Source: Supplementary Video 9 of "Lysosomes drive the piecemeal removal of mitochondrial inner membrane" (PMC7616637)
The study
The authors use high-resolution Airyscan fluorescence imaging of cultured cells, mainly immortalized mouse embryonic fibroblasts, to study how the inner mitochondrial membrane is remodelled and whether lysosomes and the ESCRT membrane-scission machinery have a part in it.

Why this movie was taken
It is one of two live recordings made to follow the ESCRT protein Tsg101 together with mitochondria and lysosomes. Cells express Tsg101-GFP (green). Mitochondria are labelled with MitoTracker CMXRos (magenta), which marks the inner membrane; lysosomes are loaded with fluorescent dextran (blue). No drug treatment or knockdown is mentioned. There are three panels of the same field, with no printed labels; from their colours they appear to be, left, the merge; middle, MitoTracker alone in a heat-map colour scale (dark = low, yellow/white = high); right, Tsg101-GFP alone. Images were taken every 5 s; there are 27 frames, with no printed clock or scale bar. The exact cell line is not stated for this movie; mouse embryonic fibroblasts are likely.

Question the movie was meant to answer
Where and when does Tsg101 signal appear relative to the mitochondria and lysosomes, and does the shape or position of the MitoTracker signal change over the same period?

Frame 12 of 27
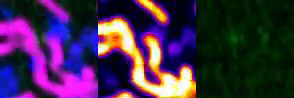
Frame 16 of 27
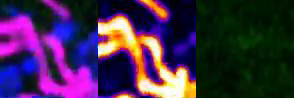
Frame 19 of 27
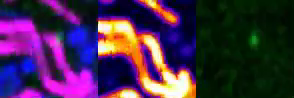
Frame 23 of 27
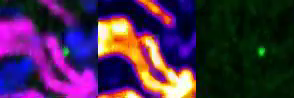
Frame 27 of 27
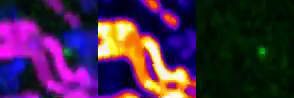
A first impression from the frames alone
The Tsg101 focus changes partner, from the mitochondrial edge to the lysosome edge. Seen: in frames 18-22 the focus overlaps the MitoTracker edge, and it stays with the mitochondrion while the lysosome is separated by a gap (19-20). It moves down the shaft, leaves the MitoTracker edge by about frame 23, and in 24-26 overlaps dextran at the lysosome edge, then dims. The shaft hardly moves. Known: ESCRT-I acts on endosomes and lysosomes and can support uptake of material into the lysosome. Inference: this order is what a small Tsg101-coated carrier or membrane piece handed from mitochondrion to lysosome would produce. A Tsg101-bearing endosome passing between the two would look the same. The ordered change of partner is more informative than simple proximity.

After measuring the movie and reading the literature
Tsg101 spot drifts from mitochondrion toward a lysosome
In one event in one movie, a spot of the membrane-cutting protein Tsg101 first overlaps a mitochondrion's edge and about 25 seconds later sits beside a lysosome, but random wandering from the same start often ends the same way and no mitochondrial cargo was detected with it.

Tsg101 belongs to ESCRT-I, which sorts cargo on endosomes and helps prepare membrane scission. The question is whether one Tsg101 spot is passed from a mitochondrion to a lysosome. The tests that would decide it, namely endosome and outer-membrane markers, z-stacks and many events, cannot be run on this file. The evidence is one event: one of two long-lived bright spots here, and none of one in the other live Tsg101 movie.

What is seen. From frame 18 the spot's centre lies inside the MitoTracker edge; by frames 23-27 it is 4-7 pixels outside, while its distance to the dextran edge falls from 5-11 to about 3 pixels. The direction holds at four thresholds. The mitochondrion barely moves, the panels are in register, and shuffling the order never gives the same change (0 of 3000).

What does not hold. The spot does not run down the shaft; it goes up, down, up and down again. It abuts the lysosome rather than clearly overlapping it. The early gap is partly the lysosome moving. The whole shift is about a third of a micrometre, near the size of the spot.

What is untested is the cause. Random walks from the same start reach as large a change in 16.5% of runs, or 4.0% if confined; copies placed elsewhere do so in 2.5%. The order is therefore at most mildly unusual, for a pattern chosen by eye. No MitoTracker excess is found on the departed spot, but the test has useful power in few frames. The lysosome shows no step in MitoTracker. An earlier spot also wanders off a mitochondrial edge without nearing dextran. A Tsg101-bearing endosome wandering between the two is the simplest reading, inferred rather than shown. This spot also fits poorly with one fixed scission neck; that says nothing about the paper's other 24 events or its knockdown.

The paper prints both ends of the event: Fig. 6f arrows the spot on the mitochondrion at 85-95 s and beside the lysosome at 120 s, leaving out the departure. Its text calls this recruitment to scission sites. Endosomal, ESCRT-linked transfer of mitochondrial material, TSG101 waves on endosomes and transient endo-lysosome contacts with mitochondria are known. What remains is modest: in this published example the Tsg101 spot is mobile.

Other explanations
1. Tsg101-coated carrier handed from mitochondrion to lysosome, about 12%. For: order of partners (0 of 3000 shuffles), 2.5-4% in the stricter nulls, static shaft. Against: 16.5% in free walks; no MitoTracker excess in the focus or step in the lysosome. That cargo test is weak: only frames 25-26 would reveal an added signal as small as 41 display units; frames 23 and 27 need about 190-205, more than the lysosomes' own glow of about 120-140. An outer-membrane or dim IMM carrier is not excluded.

2. The authors' reading, Tsg101 at a site where a lysosome pinches off IMM, about 18% for this focus. For: their fixed-cell counts and Tsg101 depletion and the arrows in Fig. 6f. Against for this focus: while on the mitochondrion in 19-20 it is 9-11 px from the lysosome, and it moves up to 8.6 px over a static shaft, so it does not mark one fixed neck. Their general claim rests on other data and is not tested here.

3. Artefact, about 5%. Registration 0,0; no saturation in 18-27 (maximum 235); separate channels in Fig. 6f agree. I did not find whether channels were taken in sequence; if so, a moving spot is offset by some pixels and the exact exit frame is unsafe.

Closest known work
Nearest: PMC7616637 (source, opened): same movie and punctum, both positions printed; read as scission-site recruitment. New here: only the omitted 100-115 s and the measured distances.
PMC5290275 (passages opened): Tsg101 and other ESCRTs colocalise with mitochondria in FCCP-treated Atg5-/- MEFs; Rab5 endosomes take up mitochondria and deliver them to lysosomes. Differs: whole stressed mitochondria, no followed punctum in the passages read.
PMC7265236 (passages opened): TOM20 mitochondrial vesicles enter PI3P/EEA1 endosomes and go to lysosomes via Tollip/Tom1. Same endosomal go-between idea; Tsg101 not followed in the passages read.
PMC6062606 (passages opened): live TSG101 on tracked endosomes rises and falls in slow waves; would explain a moving, dimming punctum without mitochondria.
PMC8076251 (passages opened): endo-lysosomes make transient kiss-and-run contacts with mitochondria, about 30% in contact; NPC2 cargo, not Tsg101.
PMC7902631 (passages opened): TSG101 at lipid droplet-mitochondrion contacts; different partner.

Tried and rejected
Misregistration: rejected, 0,0 px. Stage or shaft drift: rejected, <=0.75 px. Lysosome motion as sole cause: rejected for the mitochondrial side, but it makes part of the early gap. Mitochondrial cargo: not detected, with weak power in 3 of 5 frames. Dextran inside the focus: merge blue in 24-26 (143-161) exceeds matched points (90th percentile 105-108), which counts against a dextran-free spot, but an isolated focus far from lysosomes also reads 165, so colour compression or bleed-through is as likely. My first estimate that the track is unusual (2.5%) was weakened by walks from the true start (16.5% free, 4.0% confined). Video 10: the automatic lysosome finder picked other objects, so its distances were dropped; colocation rests on the images and on merge blue of 252-255 at the focus.

